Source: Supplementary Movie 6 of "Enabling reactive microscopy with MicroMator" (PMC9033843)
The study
The authors present software that analyses microscope images during an experiment and uses the result to decide what the microscope does next. In one test case they use light to trigger DNA recombination in chosen budding yeast cells.

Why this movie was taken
It belongs to the recombination experiments. Strain IB237 carries the light-responsive factor EL222, which drives Cre recombinase; recombination is designed to switch on Far1M-mCerulean, a Far1 variant reported earlier to arrest growth when overexpressed. Cells grow as a monolayer in a microfluidic plate at 30 °C and are imaged in bright field (grey, 63x objective). The software segments and tracks cells, picks cells far from any already targeted, and sends light to them with a micromirror device, 1 s every 6 min. Blue marks cells chosen for recombination (label in frame); it shows the light signal sent, and is not stated to be mCerulean. Single panel; no clock or scale bar. The main text and supplement disagree on the numbering of Movies 6 and 7; this follows the supplement and the frames.

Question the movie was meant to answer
Which cells receive the light signal over time, and where are they in the field?

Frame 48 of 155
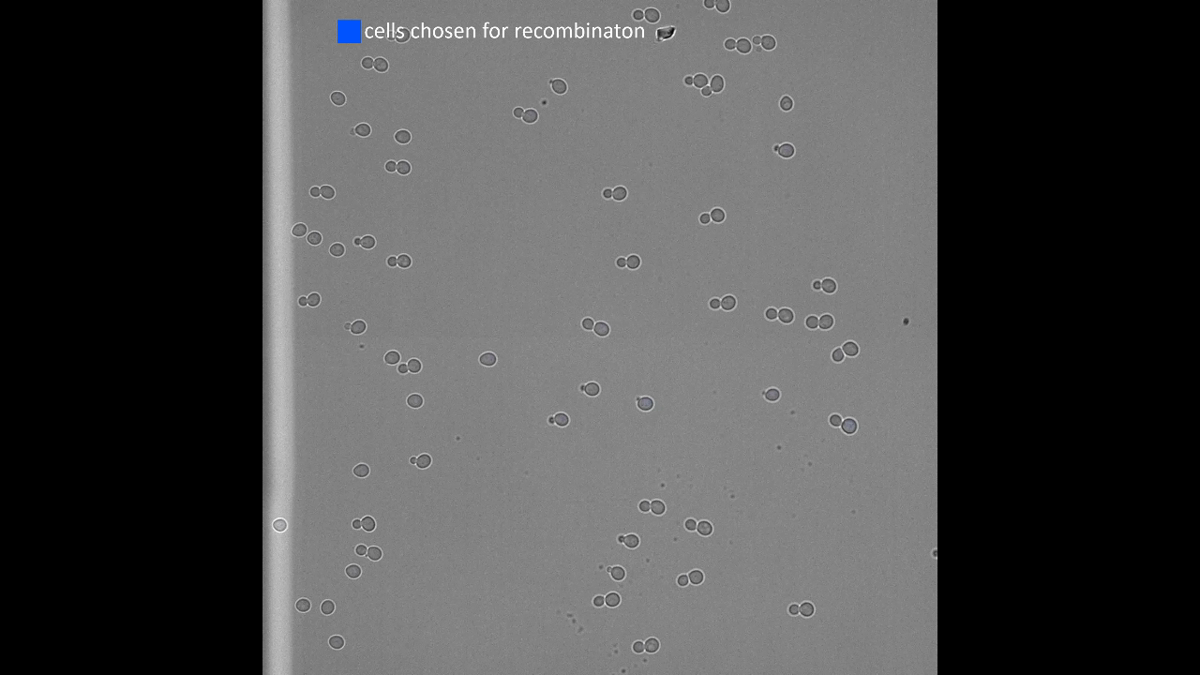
These are budding yeast dividing as a sparse monolayer, and each carries a switch that light can throw permanently. In other work, illuminated EL222 dimerises and binds its target promoter; here that drives Cre, which should rearrange the DNA so that Far1M-mCerulean is expressed. A recombined locus stays recombined and passes to descendants, so brief, repeated light could have a lasting effect. Far1 normally restrains G1 Cdk and blocks commitment to budding, so enough Far1M should hold cells in G1, while a cell already budded would probably finish that division first. The experiment tests whether light can be sent to selected cells that lie far from one another, so that each targeted lineage stays isolated.

At this point the population is cycling and unsynchronised: unbudded cells sit among mothers with tiny new buds and others with large buds. Most are single cells or mother–bud pairs with open space around them, before crowding. A few cells in the middle and right of the field carry a faint target overlay, including an unbudded cell, one with an emerging bud and a large-budded mother. The overlay reports light sent, so neither recombination nor Far1M expression is shown, and one frame cannot reveal arrest.

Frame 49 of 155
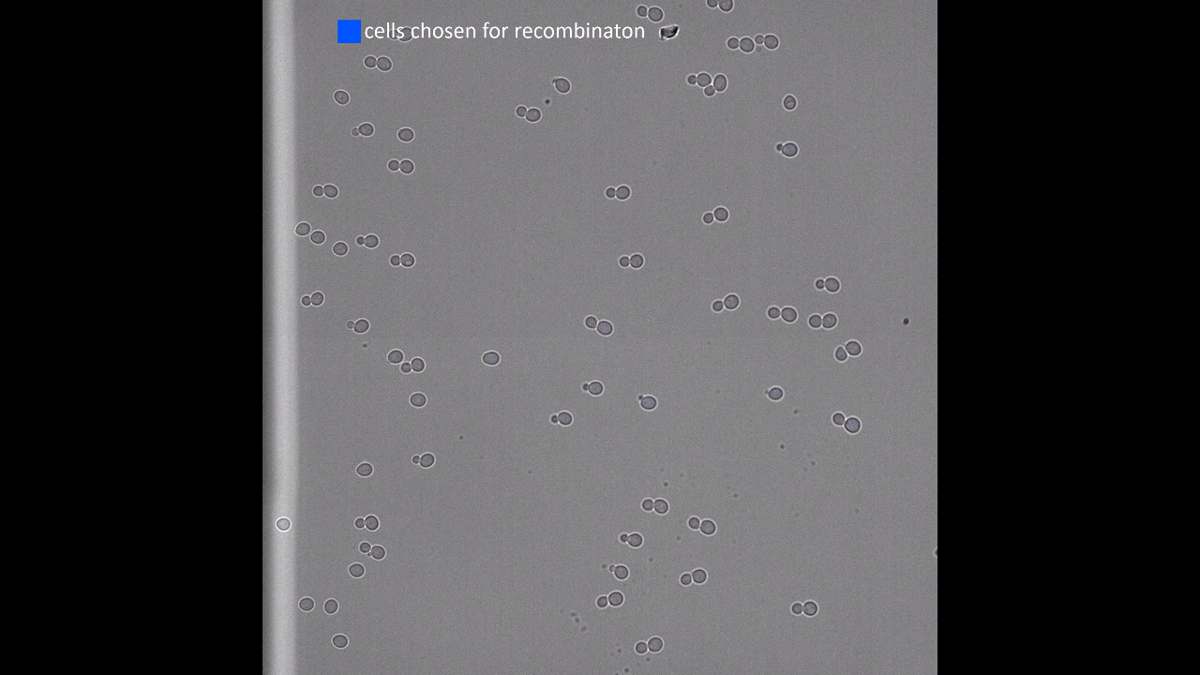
The yeast take only a small step over this single interval: the youngest buds grow. The emerging bud on a cell near the wall and the one on a marked central cell are both clearly larger, as expected if polarised secretion is feeding them, although a slight change of focus may add to it. No unbudded cell clearly starts a bud and no mother–daughter pair comes apart. That fits budding yeast, in which a bud typically takes about an hour or more to grow and one frame probably covers only a few minutes. The cells and the chamber wall shifted together, so this is field drift, and the monolayer is holding its neighbours in place.

The mark for light sent is still faint, but about twenty scattered cells, including the isolated unbudded cell and the large-budded mother on the far side, carry more of it than the rest. Targeting is therefore already wider than the few cells I listed. Even where light arrived, Cre and then Far1M would still have to be made, so continued bud growth says nothing yet about recombination or arrest.

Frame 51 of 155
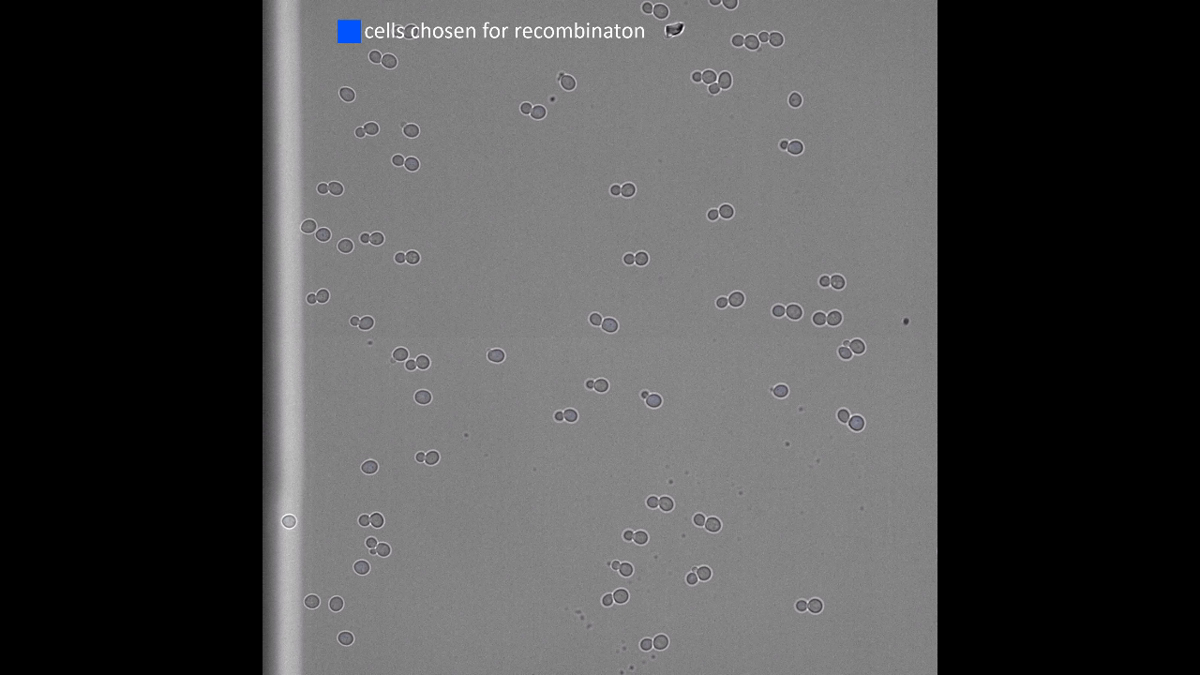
Several yeast have passed Start and begun to bud, giving the first clear new buds. A previously unbudded cell beside a mother–bud pair now has a tiny bud, as does another near the chamber wall. In at least two pairs the larger cell has started a new bud right beside the junction with its attached partner, so the mother has re-entered the cycle before her daughter. In budding yeast, daughters are born small and usually spend longer in G1, and budding next to the last division site fits an axial pattern. Underneath, Cdc42 probably focuses actin and secretion at each site.

Cells marked for light are growing too: existing buds on two have enlarged, and the isolated central cell may show the first bump of a bud. Light has therefore not visibly stopped budding, which fits a lag in Cre and Far1M production but cannot rule out failed recombination. The faint mark persists in scattered cells, including several near the wall, and separates them more clearly from their neighbours.

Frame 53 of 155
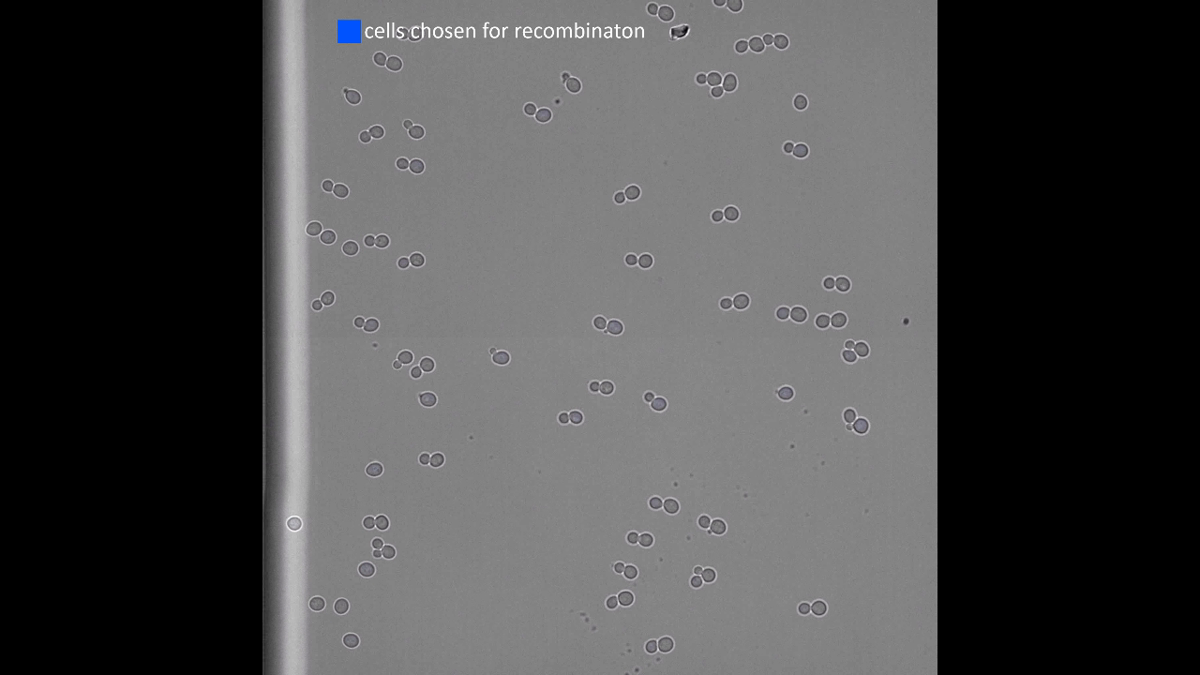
Light-targeted yeast are still entering new cell cycles, so no arrest is visible yet. Two marked mothers, the large-budded one on the far side and one near the centre, have each put out a tiny new bud beside the junction with their attached partner. Because a mother normally rebuds only after dividing, the "large bud" I described on the far-side mother was probably already a daughter, held on by the cell wall. The isolated central cell's possible bump is now a distinct bud, confirming that this marked cell budded. A marked cell nearer the wall shows a small bump.

Unmarked-looking cells do the same: one near the wall has budded, and young buds elsewhere have enlarged, as expected if polarised secretion is feeding them. Start precedes bud emergence, so these targeted cells may have committed before enough Far1M could accumulate, if recombination has occurred at all. Several cells, some marked, remain unbudded; two frames cannot separate arrest from ordinary G1.

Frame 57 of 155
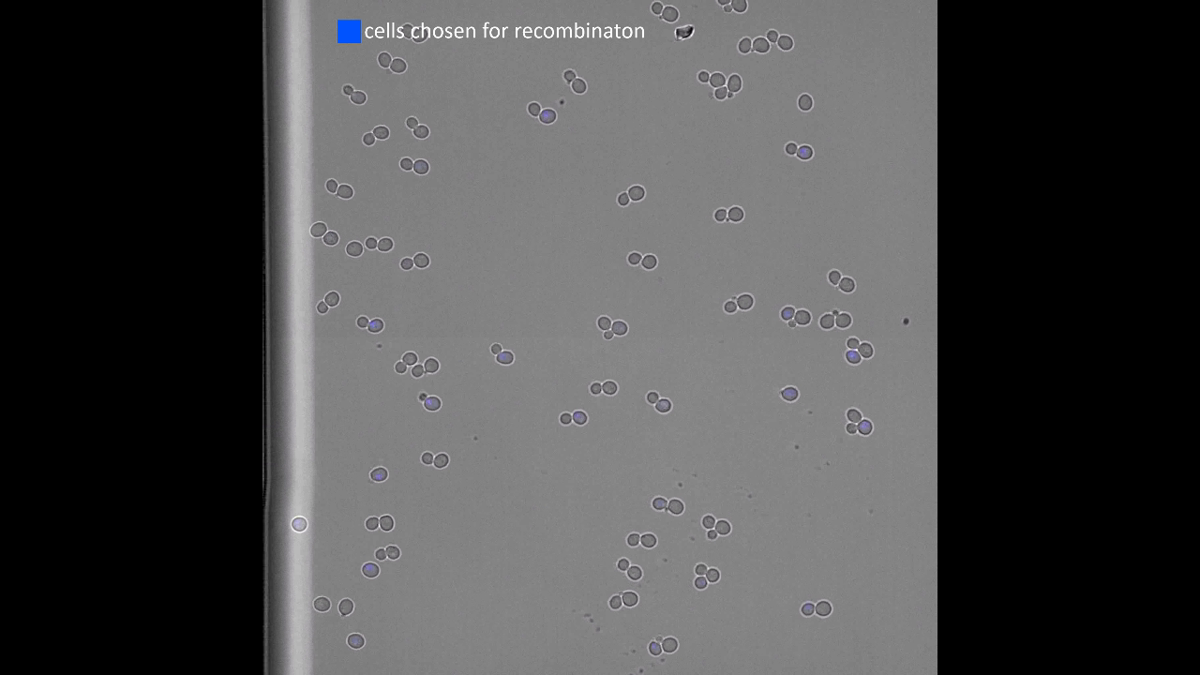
The yeast keep cycling through the light treatment, including targeted cells. The marked central cell's bud has enlarged, and the marked cell nearer the wall has turned its bump into a definite bud. At least four mother–daughter pairs have started a new bud beside the old division site, some with a marked member. Near the wall, one attached cell has disappeared while its partner keeps a growing bud, so cytokinesis was already complete; flow probably removed the daughter. A few marked cells still lack a clear bud, but this is too short to call G1 arrest.

The mark rises about threefold in the targeted cells while other cells stay at background. More cells look marked, but the newly obvious ones already carried a weak tint that held steady until frame 54, so the same targets are brightening rather than a wave of new ones being chosen. A steady baseline followed by a rise would suit lit cells that start making a fluorescent protein after a delay. The mark is usually in only one member of a pair, and is brightest as a patch inside the cell, which an even light mask would not predict. My reading of it as purely light sent is therefore less secure: it could include uneven illumination, autofluorescence or possibly Far1M-mCerulean.

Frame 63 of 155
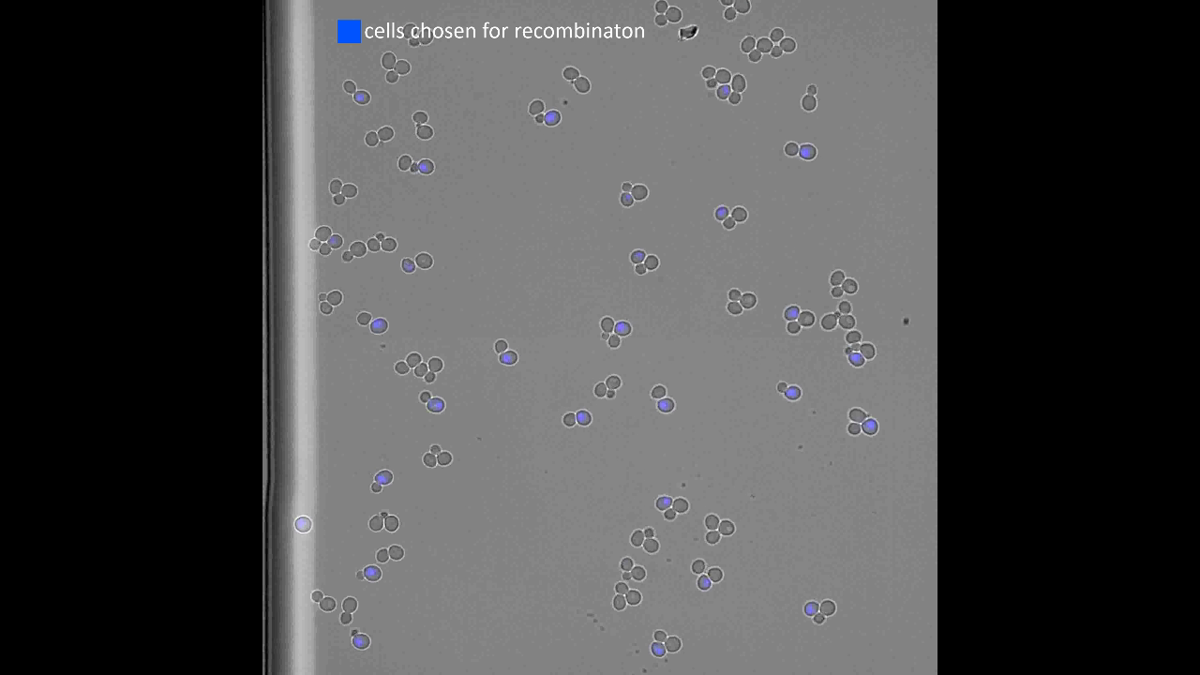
The targeted yeast are still passing Start, which argues against an effective G1 block so far. Three marked cells near the wall that I had left open as possible G1 cells have each budded, one after another, as has the isolated marked cell on the far side. Unmarked cells do the same, and many pairs have become trios as mothers rebud. The marked cell on the wall stays round and unbudded, but a single cell in an unusual place is weak evidence for arrest.

The mark strengthens about threefold again. About 28 cells are now plainly marked, some of them mothers and some the smaller partner of a pair, and nearly all had the weak tint earlier, so this is still the first set of targets. The mark is often one per cluster and is not evident in most new buds. It remains patchy inside cells. That would suit accumulating nuclear Far1M-mCerulean, since Far1 can be nuclear, but it could also be how targeting is displayed; part of the rise at frame 60 is probably compression. If it is Far1M, its level may still be too low, or these cells committed before it accumulated.

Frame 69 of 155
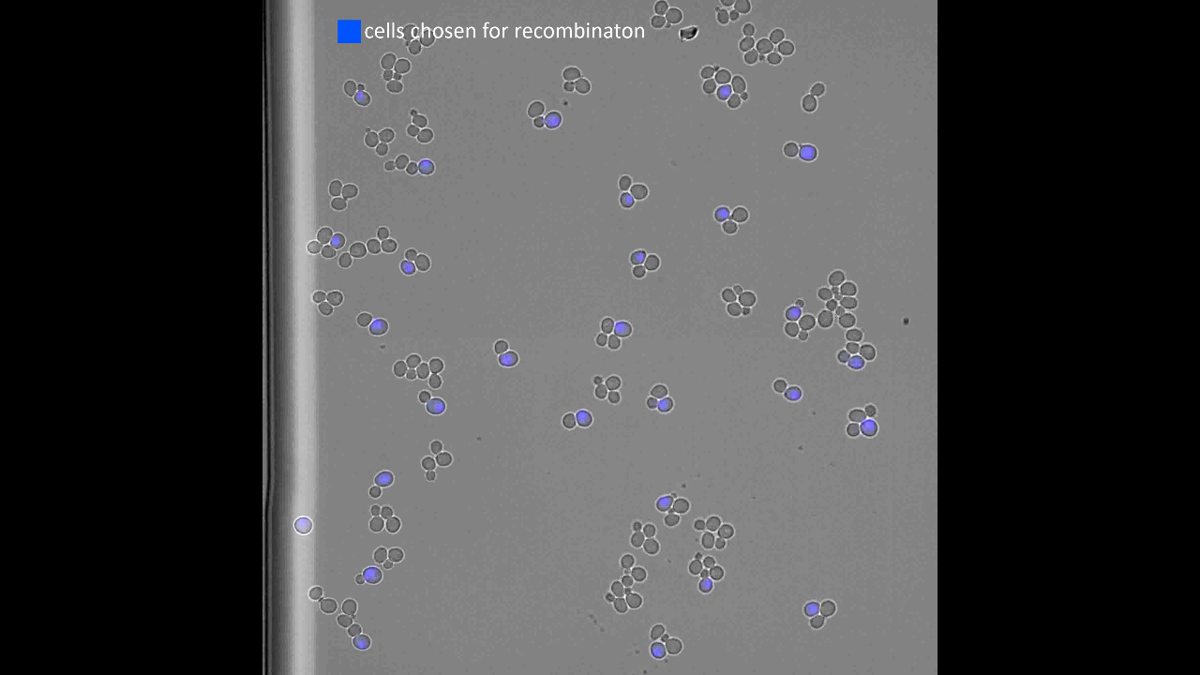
The yeast are starting to diverge in a way that would fit a G1 block in some targeted cells, which softens my last note. Unmarked pairs have passed Start freely: several have gained one or two new buds, and unmarked trios have become clusters of four or more as mothers and first daughters bud. Several pairs with a marked member, such as the one on the far side and two in the centre, add no clear bud, while the marked cell stays conspicuously large. Far1 restrains G1 Cdk but leaves biosynthesis running, so arrested cells would probably keep growing.

The response is uneven. One marked cell beside the crowded cluster starts a fresh bud, and so does one near the wall. A further central pair becomes a trio as a small bud grows beside the marked cell, though the unmarked partner could be its parent.

The same cells stay marked, with no obvious additions, and the mark strengthens in several. Most attached buds remain unmarked, but two young ones, the new one in the central trio and one in the crowded cluster, take on a faint tint as they enlarge. Light or glow spilling from the bright neighbour, or protein shared through the bud neck, could explain that, so the signal still cannot be assigned to Far1M. A longer unbudded period is needed to separate arrest from ordinary G1.

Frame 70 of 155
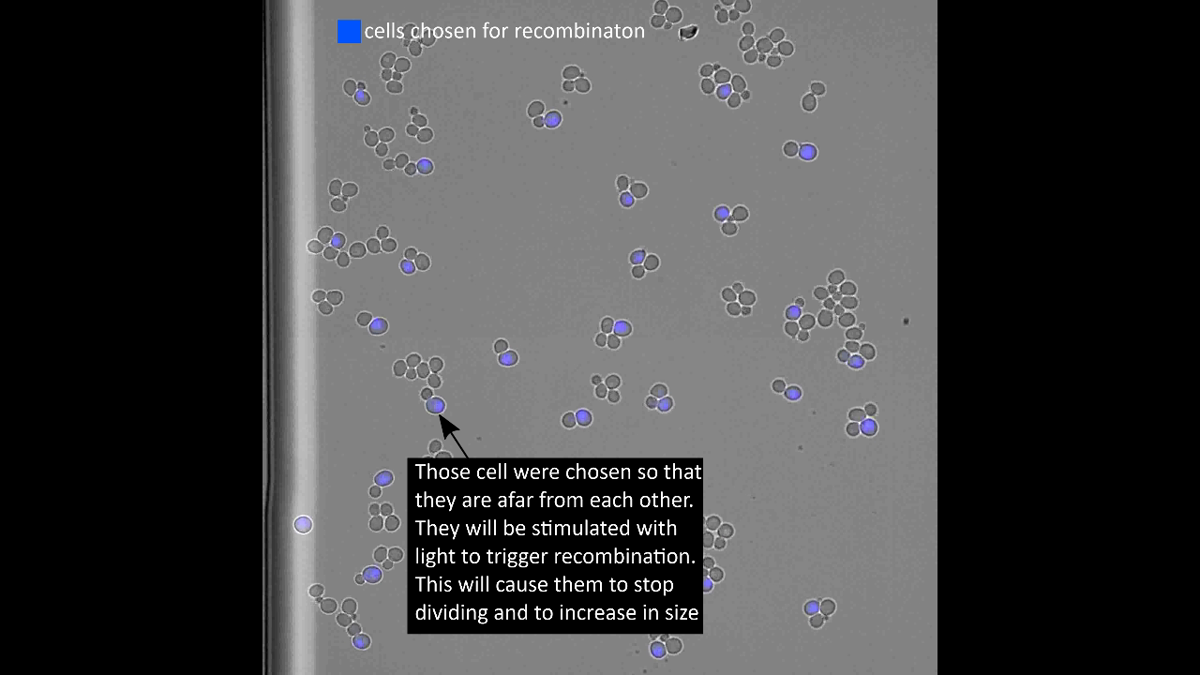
The targeted yeast mostly add no clear new bud over this interval, although the young buds already on two marked cells enlarge a little, while an unmarked cell in the crowded cluster far from the wall appears to start one. This fits the split seen earlier, but one interval is too short to strengthen the case for G1 arrest. The new caption gives the intended outcome: recombined cells stop dividing but keep enlarging, as expected if Far1M restrains G1 Cdk while biosynthesis continues. It states the design and doesn't show that recombination occurred. The arrowed cell, much larger than its attached partner, already has the predicted look.

A faint signal now also reaches the third cell of the central trio and perhaps the partner in a nearby pair. It lies beside the bright cell, so stray light or glow is a likely source; inherited recombined DNA, shared protein or flicker are also possible, so single-cell confinement is uncertain.

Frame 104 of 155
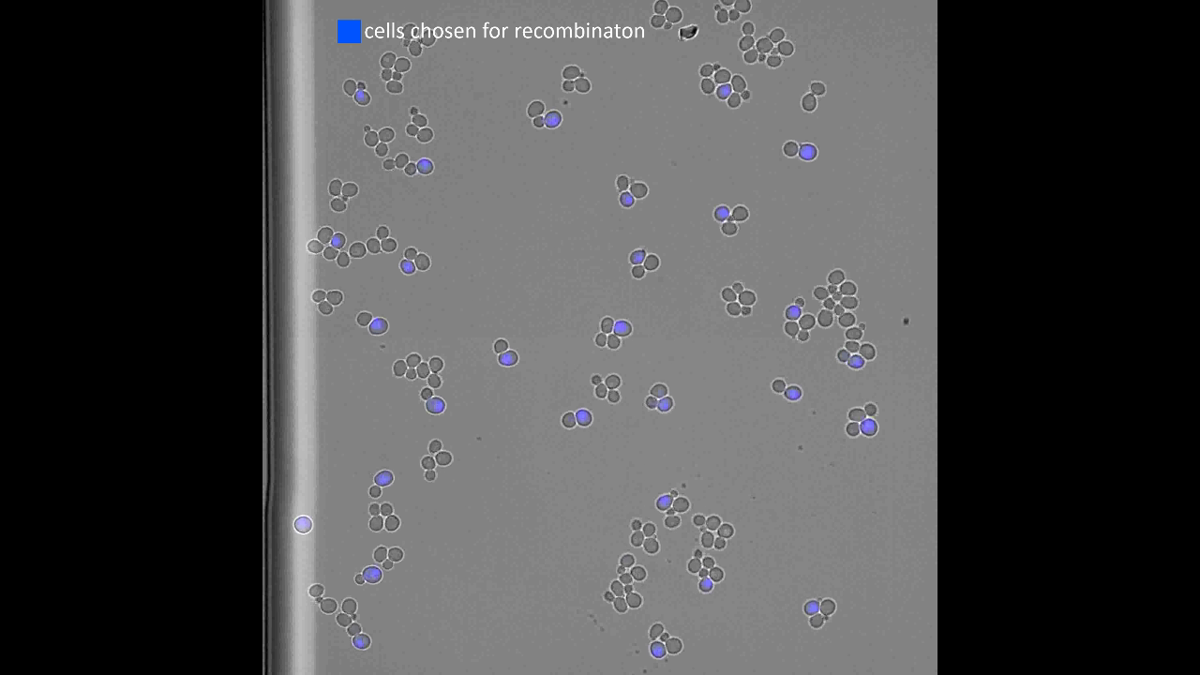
The yeast show no measurable growth or division in either targeted or unmarked cells: the same small buds sit at the same junctions and the marked mothers keep the same size. Unmarked lineages were budding freely just before, and 34 frames of real time should have enlarged their buds and added new ones. The movie was therefore almost certainly held still for the caption, so this gap is not evidence of G1 arrest. The faint signal in the partners of marked cells is also unchanged, but a held image cannot tell real signal from flicker.

With the caption gone, the hidden cells can be compared. Several unmarked clusters contain many cells and young buds, consistent with repeated passage through Start. One marked cell nearby lies against a tiny bud shared at the junction with its unmarked partner, so which of them budded is unclear. Any Far1M effect there remains unproven.

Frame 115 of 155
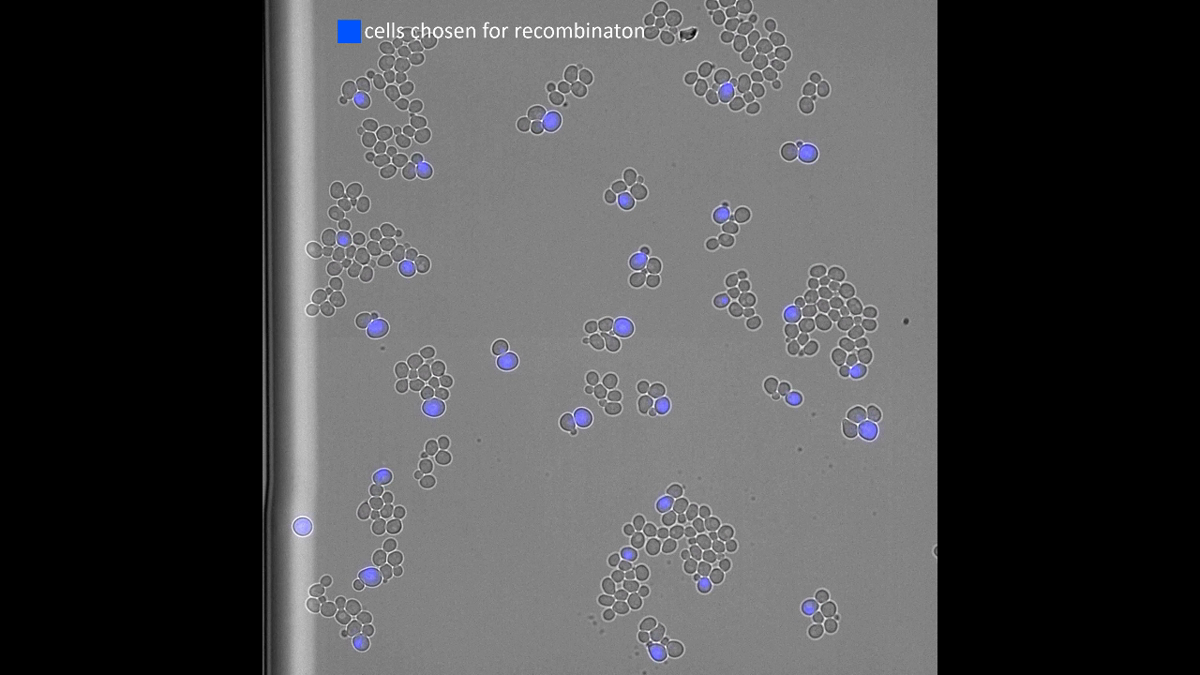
Unmarked yeast are now proliferating much faster than their targeted neighbours, the clearest support so far for G1 restraint. Cell number in the field rises about 1.7-fold and some unmarked clusters merge. About ten of the 28 early targets, mostly large mothers such as the far-side cell and the one below the enlarging cluster near the wall, swell by roughly 15% in diameter with no new bud that grows on. Ongoing biosynthesis with blocked Start would produce this, probably through Far1M. The unlit neighbours are a built-in comparison, but lit cells without Far1M are missing.

The block is far from complete. About as many marked cells, mostly the smaller partners of pairs, put out a bud that enlarges, and they widen only slightly. A marked central cell slowly enlarges a small bud, another starts one late, and tiny buds at the junctions of some pairs have an uncertain parent. Larger cells may simply have made enough Far1M sooner.

Two further cells, one in a central cluster and one in the lower colony, gain signal gradually, probably as added targets. That suits accumulating protein better than a simple light mask, but isn't proof. Faint signal in partners sits on the side facing the bright cell, which favours stray light or glow over inheritance or sharing. One unmarked partner in a central pair becomes pointed and then buds. Colony expansion is also bringing several targets into shared clusters, eroding their isolation.

